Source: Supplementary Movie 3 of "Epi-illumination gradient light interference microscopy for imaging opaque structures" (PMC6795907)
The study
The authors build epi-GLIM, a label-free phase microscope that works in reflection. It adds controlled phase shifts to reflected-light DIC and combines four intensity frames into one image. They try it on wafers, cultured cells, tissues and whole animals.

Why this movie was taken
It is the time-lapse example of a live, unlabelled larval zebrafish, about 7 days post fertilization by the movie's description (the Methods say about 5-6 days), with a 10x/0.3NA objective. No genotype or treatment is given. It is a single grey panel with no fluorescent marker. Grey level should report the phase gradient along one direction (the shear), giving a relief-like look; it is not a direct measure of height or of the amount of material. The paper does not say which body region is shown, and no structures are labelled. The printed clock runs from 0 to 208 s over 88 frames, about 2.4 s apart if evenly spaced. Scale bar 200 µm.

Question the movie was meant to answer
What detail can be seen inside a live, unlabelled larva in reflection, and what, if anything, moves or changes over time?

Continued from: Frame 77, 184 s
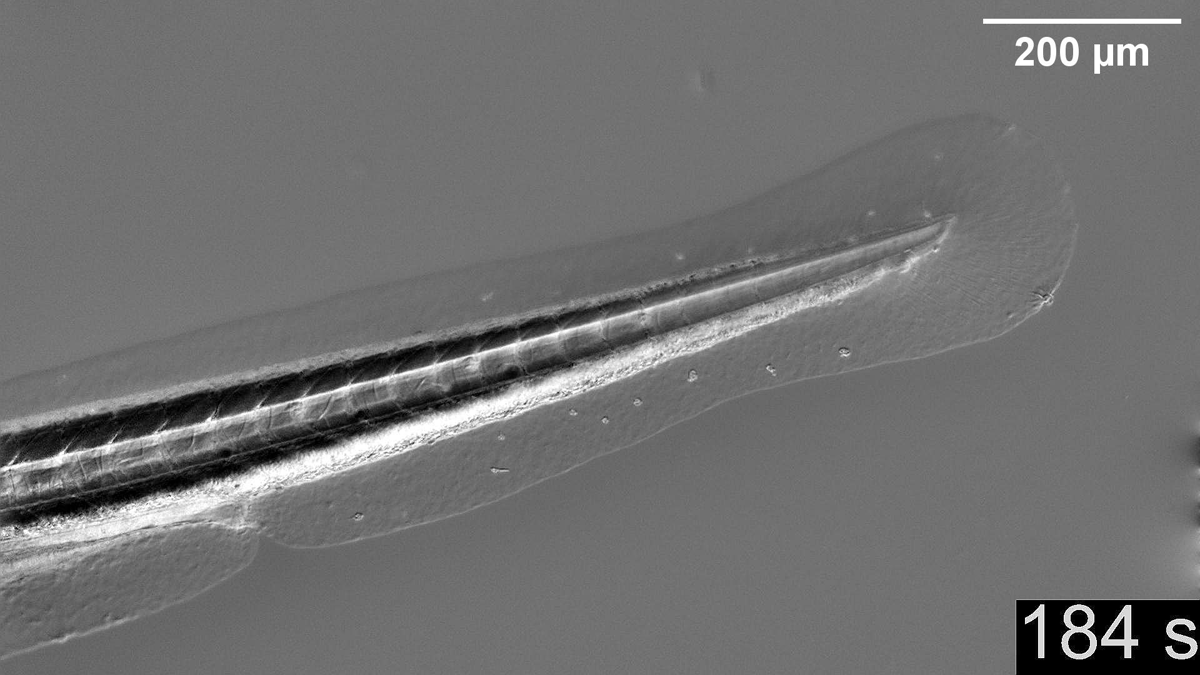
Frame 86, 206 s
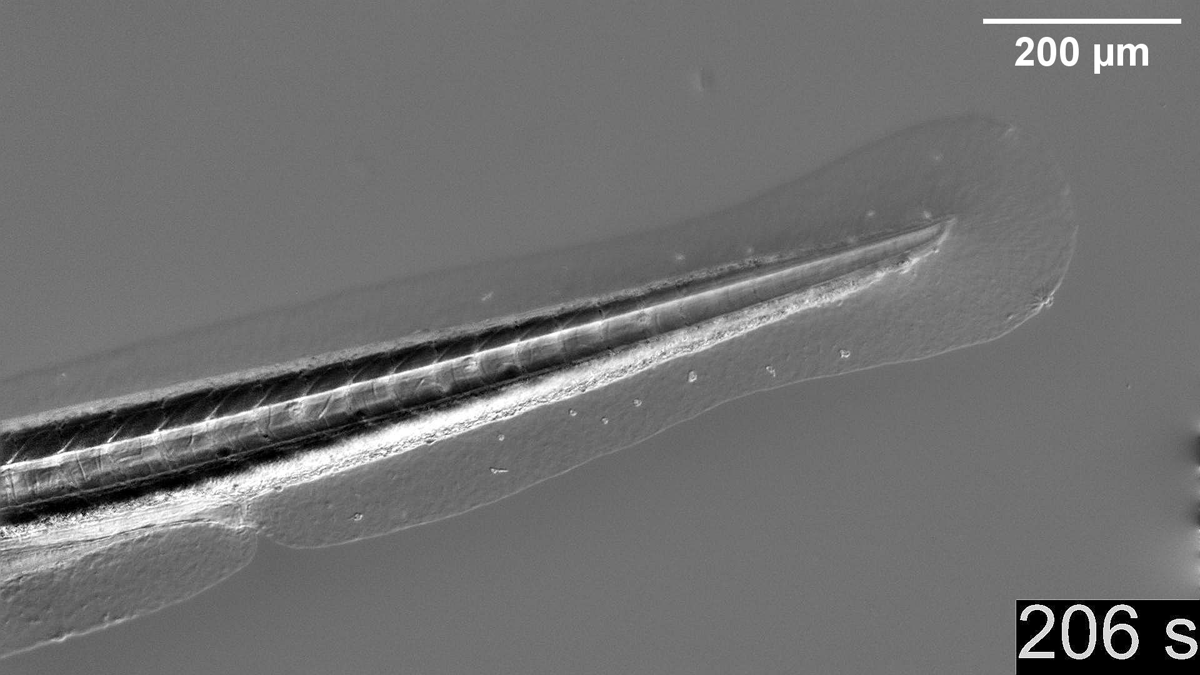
The tail rests until about 201 s, then within 2-3 s begins to turn again in the same sense as at 172-174 s. By 206 s the trunk end in view has risen about 1 µm dorsally and the notochord tip has sunk about half a micrometre ventrally, with the axis still straight. The larva is therefore very still but not motionless; it may be anaesthetized or restrained, though the background does not say.

The myosepta, short and bright near the notochord until about 189 s, lengthen from 191-194 s into thin oblique lines that persist to 206 s with unchanged spacing, so the muscle blocks do not shorten. The probable actinotrichia beyond the notochord tip give way to pebbled surface, and the ruffled spot on the distal ventral margin loses its dark outline, more likely through defocus than healing. The hindgut's lengthwise lines sharpen toward the vent without a constriction.

Blood flow runs on unchanged over these 22 s, with the caudal vein's texture replaced at every frame. The dark spot on the notochord's ventral border stays put, as a fixed structure should, and the ventral-fold bodies show no crawling beyond the tail's own shifts.

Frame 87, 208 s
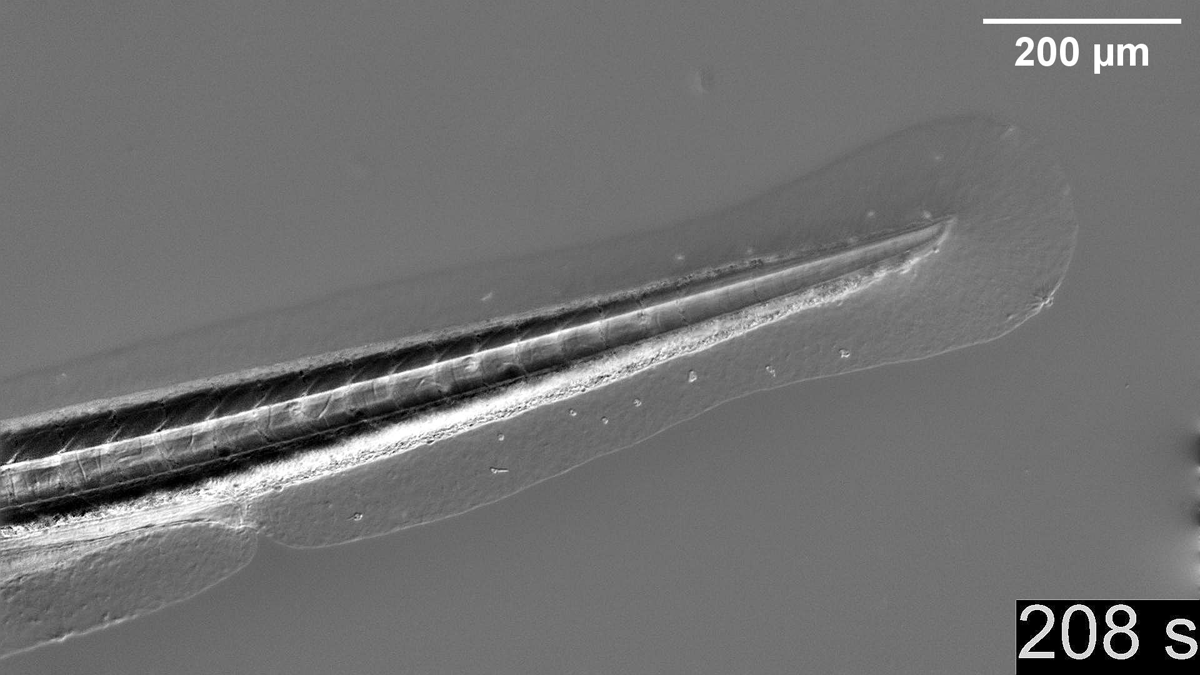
The tail is extended, straight and quiet at 208 s, holding the slight turn it made at 201-206 s. In the last 2 s the myosepta fade slightly and their curved dorsal ends show a little more clearly, but they keep their spacing along the notochord, so the muscle blocks have not shortened. The notochord's transverse walls, the dark spot on its ventral border and the ventral-fold body behind the vent all hold position. The hindgut's lower border still runs unbroken to the vent, with no constriction.

Blood is still flowing: the caudal vein's fine texture changes between these two frames while the tissue around it is almost identical. Over 208 s, then, reflection resolves septa, probable vacuolated-cell boundaries, gut outline and fin texture without labels, and circulation shows itself as contents that never repeat in the axial, intersegmental and dorsal longitudinal vessels. Flow direction and speed stay unknown, because blood cells at typical larval speeds move too far between frames. Fixed tissues pass in and out of focus, and the tail pivots a few times by a fraction of a degree as one straight rod. No swimming bend, peristaltic wave or cell crawling is shown.

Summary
The larval tail is a flexible beam fed by blood. Segmental muscle pulls through myosepta on either side of a notochord, which resists shortening, and spicules, probably actinotrichia, stiffen the thin fin fold. The box-like compartments in the anterior notochord are probably vacuolated cells; lines crossing it once per segment are intersegmental vessels.

From 0 to 208 s blood flowed without a visible pause. The caudal vein's texture was almost wholly replaced at every frame, as little alike after 2.4 s as after minutes, while septa, gut and epidermis kept theirs. About 17 intersegmental vessels, the probable caudal artery and the dorsal longitudinal vessel show the same turnover, and artery and vein converge near the notochord tip.

The tail stayed straight, but turned slightly as one rod: tip dorsally at 34-46 s (a quarter of a degree, about 2 µm at the tip) and less at 97-106 s, then the opposite way at 170-177 s and from 203 s. Septal spacing of roughly 50 µm did not change, so no muscle block visibly shortened. Fixed tissues also crossed focus, with brief changes at 34, 48, 92, 128 and 153 s. The hindgut showed no travelling constriction and the ventral-fold bodies no crawling. One last frame, at 211 s, shows an empty field.

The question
The movie answers the question of detail well: reflection without labels resolves myosepta, notochord compartments, gut outline and epidermal texture (0, 53 and 208 s), and a spicule fan (34, 92 and 128 s). Identities rest on position and pattern, because no marker confirms them.

It also answers the question of movement. What moves is blood: the places whose contents never repeat trace the known plan of trunk vessels (PMC10721208), and dark beads, probably blood cells, change place in the intersegmental vessels (0-9 and 65-77 s, for example). Direction and speed are not resolved: blood in the main vessels of other larvae averages about 0.5 mm/s (PMC9719527), over a millimetre between frames. No swimming bend, gut wave or crawling is shown. A speck in the medium drifts some 200 µm from about 30 to 190 s, probably debris.

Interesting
First, the small pivots begin within seconds and relax over 10-20 s with the axis straight. A focus jolt or stage shift would hardly rotate the tail, so I think the larva moved, perhaps through faint trunk or head movement, though drift in the medium is possible. The empty field at 211 s could mean that it swam away between frames, or that the field was moved; nothing shows which. A wider field, faster imaging and a comparison with and without anaesthetic would test this.

Second, small bodies in the ventral fold stay put from 0 to 208 s. They could be resident immune cells, shed epidermal cells or surface debris, and 3.5 minutes does not exclude slow crawling. A leukocyte reporter line, a dead-cell dye and an hour of imaging would separate these.

Third, no branched melanophores are evident, although wild-type larvae of this age usually carry them along the tail. The fish may lack pigment, or phase-gradient contrast may hide absorption. My confidence is low; a bright-field image would settle it.

